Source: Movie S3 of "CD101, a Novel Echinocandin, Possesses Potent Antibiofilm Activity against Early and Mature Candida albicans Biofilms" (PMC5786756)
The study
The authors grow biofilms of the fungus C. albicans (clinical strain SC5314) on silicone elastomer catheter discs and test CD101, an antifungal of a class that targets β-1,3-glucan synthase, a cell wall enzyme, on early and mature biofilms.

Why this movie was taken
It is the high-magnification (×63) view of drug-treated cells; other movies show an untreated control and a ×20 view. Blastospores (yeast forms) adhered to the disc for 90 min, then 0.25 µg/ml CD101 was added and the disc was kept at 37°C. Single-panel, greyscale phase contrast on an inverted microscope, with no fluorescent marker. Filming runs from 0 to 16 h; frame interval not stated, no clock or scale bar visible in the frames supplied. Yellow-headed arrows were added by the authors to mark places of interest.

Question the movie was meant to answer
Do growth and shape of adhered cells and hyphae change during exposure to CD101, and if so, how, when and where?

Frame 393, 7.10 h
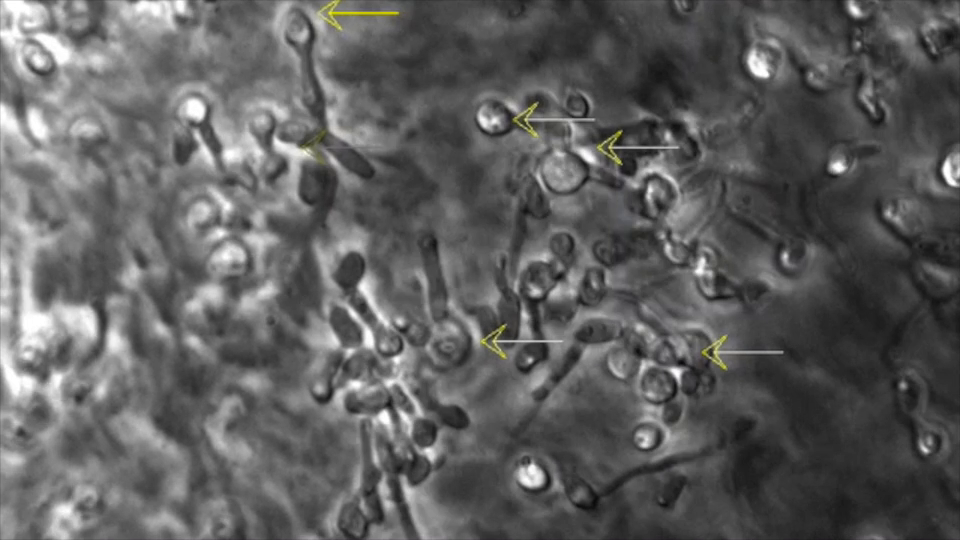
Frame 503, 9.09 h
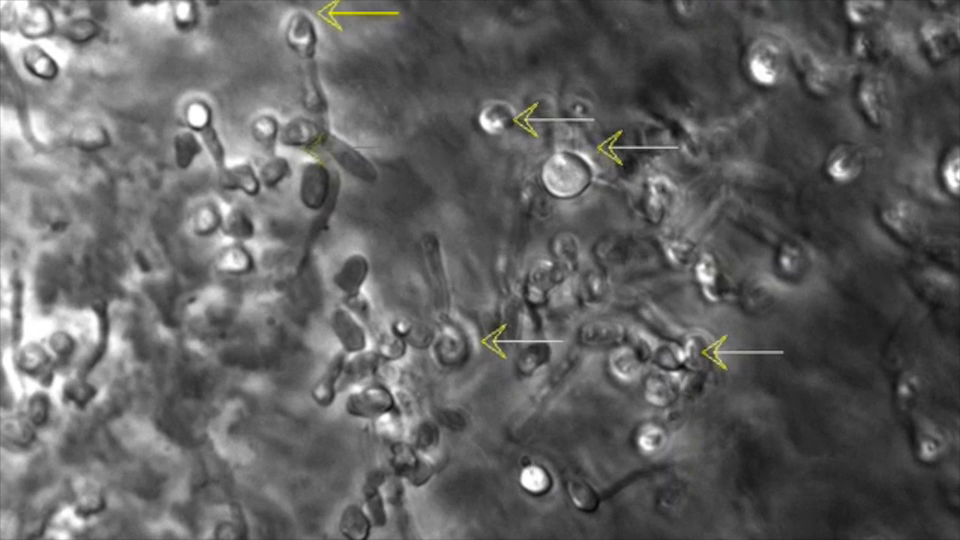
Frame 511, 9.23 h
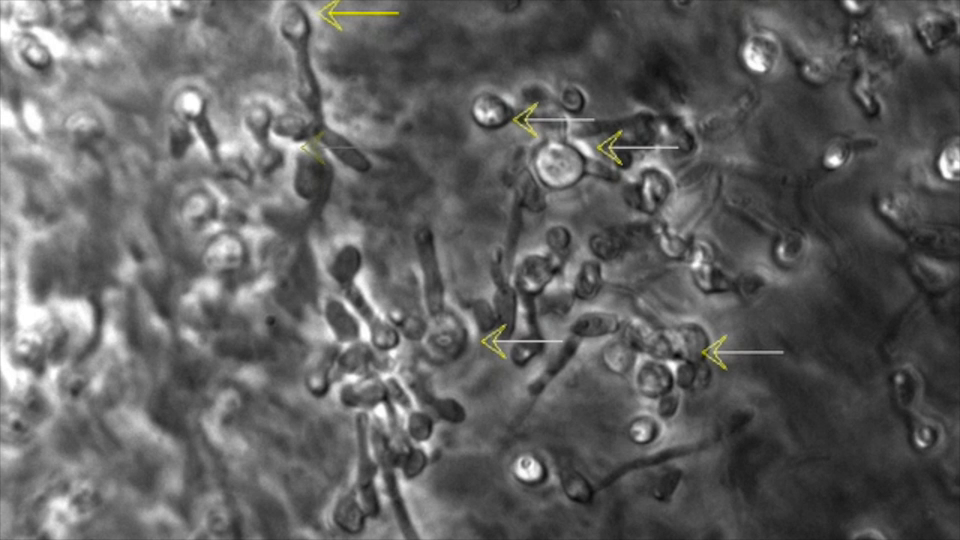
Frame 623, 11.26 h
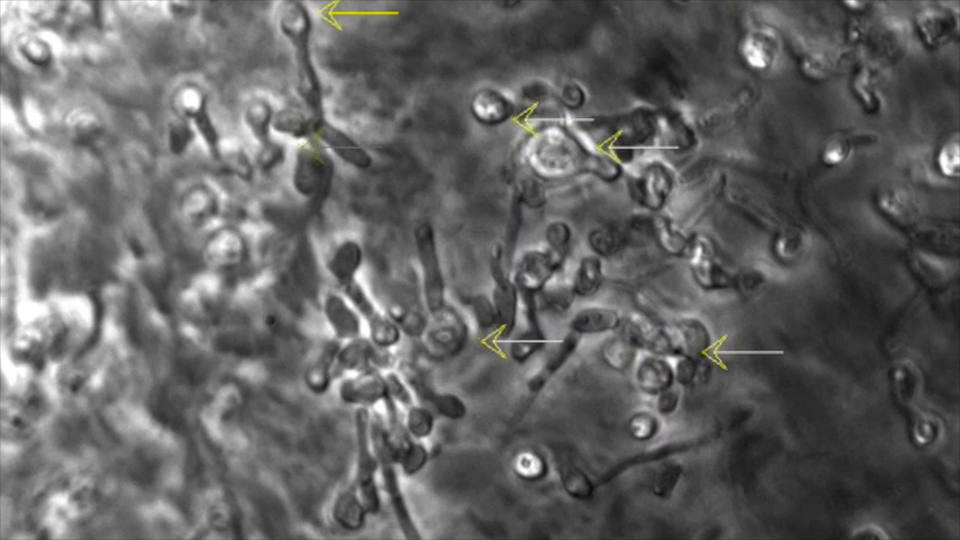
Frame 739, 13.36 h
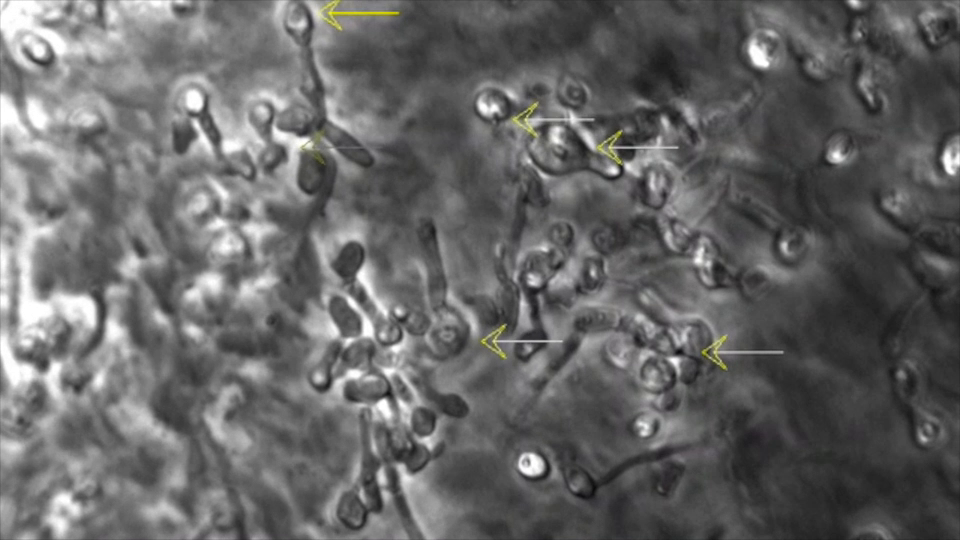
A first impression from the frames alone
Slow swelling speeds up again before rupture, with a change of internal texture. This cell creeps larger from about 5 to 9 h. Between about 9.6 and 11.3 h its smooth interior becomes coarse with dark specks that change position, its shoulder opens toward the stalk, and it widens faster until it fails between 11.98 and 12.16 h. The two phases suggest a second event inside a cell that had nearly stabilised. Possible causes are vacuole enlargement or fragmentation, yielding of older wall at the shoulder, or loss of a chitin-supported balance. Moving specks may mean dilute cytoplasm or particles in a large vacuole. A texture change before rupture could be a visible early warning. The evidence is one cell.

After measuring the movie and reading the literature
Contents of drug-swollen fungal cells loosen, then freeze
In three of five drug-swollen fungal compartments measured, the contents became more mobile from image to image during swelling, and in two of these three the swollen body then changed abruptly in appearance and its contents froze.

What is not established comes first. The proposed second growth phase and the texture onset near 9.6 h are not supported: a smooth curve fits growth as well or better, no texture break is supported, and the stage and focus jump at 9.2 h. The cause of anything seen here is untested, as there is no wall, membrane or vacuole marker.

An echinocandin blocks the main wall glucan, so a living cell should bulge under turgor and may burst. The paper reports both. In this sphere, swelling does speed up: radius 18.6 px at 6.2 h, 21.4 at 9.2 h and 27.2 at 12.0 h, with a constant rate rejected after allowing for focus. It had not nearly stabilised just before. This was measured in one cell.

Texture varies with focal level: consecutive images give contrasts of 0.076 and 0.047, and specks are visible before 9.6 h. Within a level it still rises late.

The clearest measurement is how much the interior resembles itself one image later. In the target it falls from 0.95 at 3-5 h to 0.77 by 7-8.5 h and 0.43 in the last hour (0.52 after allowing scale and rotation), while control patches stay at 0.89 or above. After collapse it is 0.98. From about 10.4 h the stalk also brightens and opens into the sphere.

I then measured four more swollen compartments. Two loosen: the large one in S4 (0.97 to about 0.7) and the body in S2 (0.95 to 0.82). Two do not: the second-arrow cell shows no downward trend, and the small S4 compartment goes the other way. Thus loosening is 3 of 5. Of those three, two end abruptly and then freeze: the target darkens, and the S2 body brightens at frames 611-615 and then reads 0.98. The S4 compartment had not failed by the end. The S2 and S4 values were not corrected for outline change or focus.

The simplest reading is one process of wall yielding with dilution or vacuolation of contents, then loss of integrity. That is inference. A late loss of the barrier to the stalk may be added. Neither texture nor mobility is shown to predict rupture.

Fig. 5 shows this cell as '16 h' but intact, matching the movie near 12 h, so absolute times are uncertain. Figs 2, 4 and 6 add no dynamics. The nearest paper opened, on fission yeast drumstick cells, describes progressive swelling and two kinds of death; the time course of loosening and freezing is what is left as new.

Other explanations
1. Focus or stage artefact. Explains much of the smooth/coarse alternation and the apparent 9.6 h onset; not the within-level rise, the growth, or correlation loss against stable controls. 7% as whole explanation, certain as contributor.
2. Discrete second event at 9-10 h (vacuole fragmentation, shoulder yield). Broken-line growth puts it near 9.1 h, but quadratic is better and the break coincides with the stage jump. 10%.
3. Loss of a barrier between sphere and stalk at about 10.4 h, as an added late step. Stalk brightens and funnel opens. No septum stain. 20%.
4. Moving bodies in one large vacuole rather than dilute cytoplasm. Not separable in phase contrast.
5. Change of outline alone lowers correlation. In the target, scaling and rotation leave the trend; in S2 and S4 not excluded.
6. Texture or mobility as a specific warning of rupture. Not supported: the second-arrow cell turns coarse as it stops swelling and rounds up, without emptying; S4 large loosens without collapse; only 2 of 3 loosened bodies failed.

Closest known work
Nearest: PMC8706178 (passages opened): fission yeast on echinocandins form drumstick cells by progressive pole swelling, many alive at 3 h, and die with or without leakage. Same: bulb on a stalk, more than one outcome. Differs: species, hours; no interior mobility in passages read.
PMC5786756 (source, passages and figures opened): same cell; bulging and bursting only.
PMC12884456 (passages opened): live imaging on caspofungin, C. albicans hyphal lysis from about 4 h; presumed vacuolation described for AmBisome. No swelling kinetics or mobility in passages read.
PMC10002279 (passages opened): caspofungin swelling ascribed to weak wall yielding to turgor. Same mechanism, no kinetics of contents.
Kaneko et al. (micafungin, biofilm) known only through the source.
Left as new: the time course of interior loosening and freezing in single swollen compartments.

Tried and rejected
Partial-outline circle fit slid along the edge; discarded. First contour pass caught the halo before frame 303; replaced there. First control patches misplaced, repositioned; the (760,97) patch is out of focus and counts as background. Neck width could not be measured cleanly from fixed cross-sections. My first reading that S2's body does not fail was wrong: it changes abruptly at frames 611-615. Growth of S2 and S4 bodies was not measured. A dye or vacuole test cannot be run on these files.

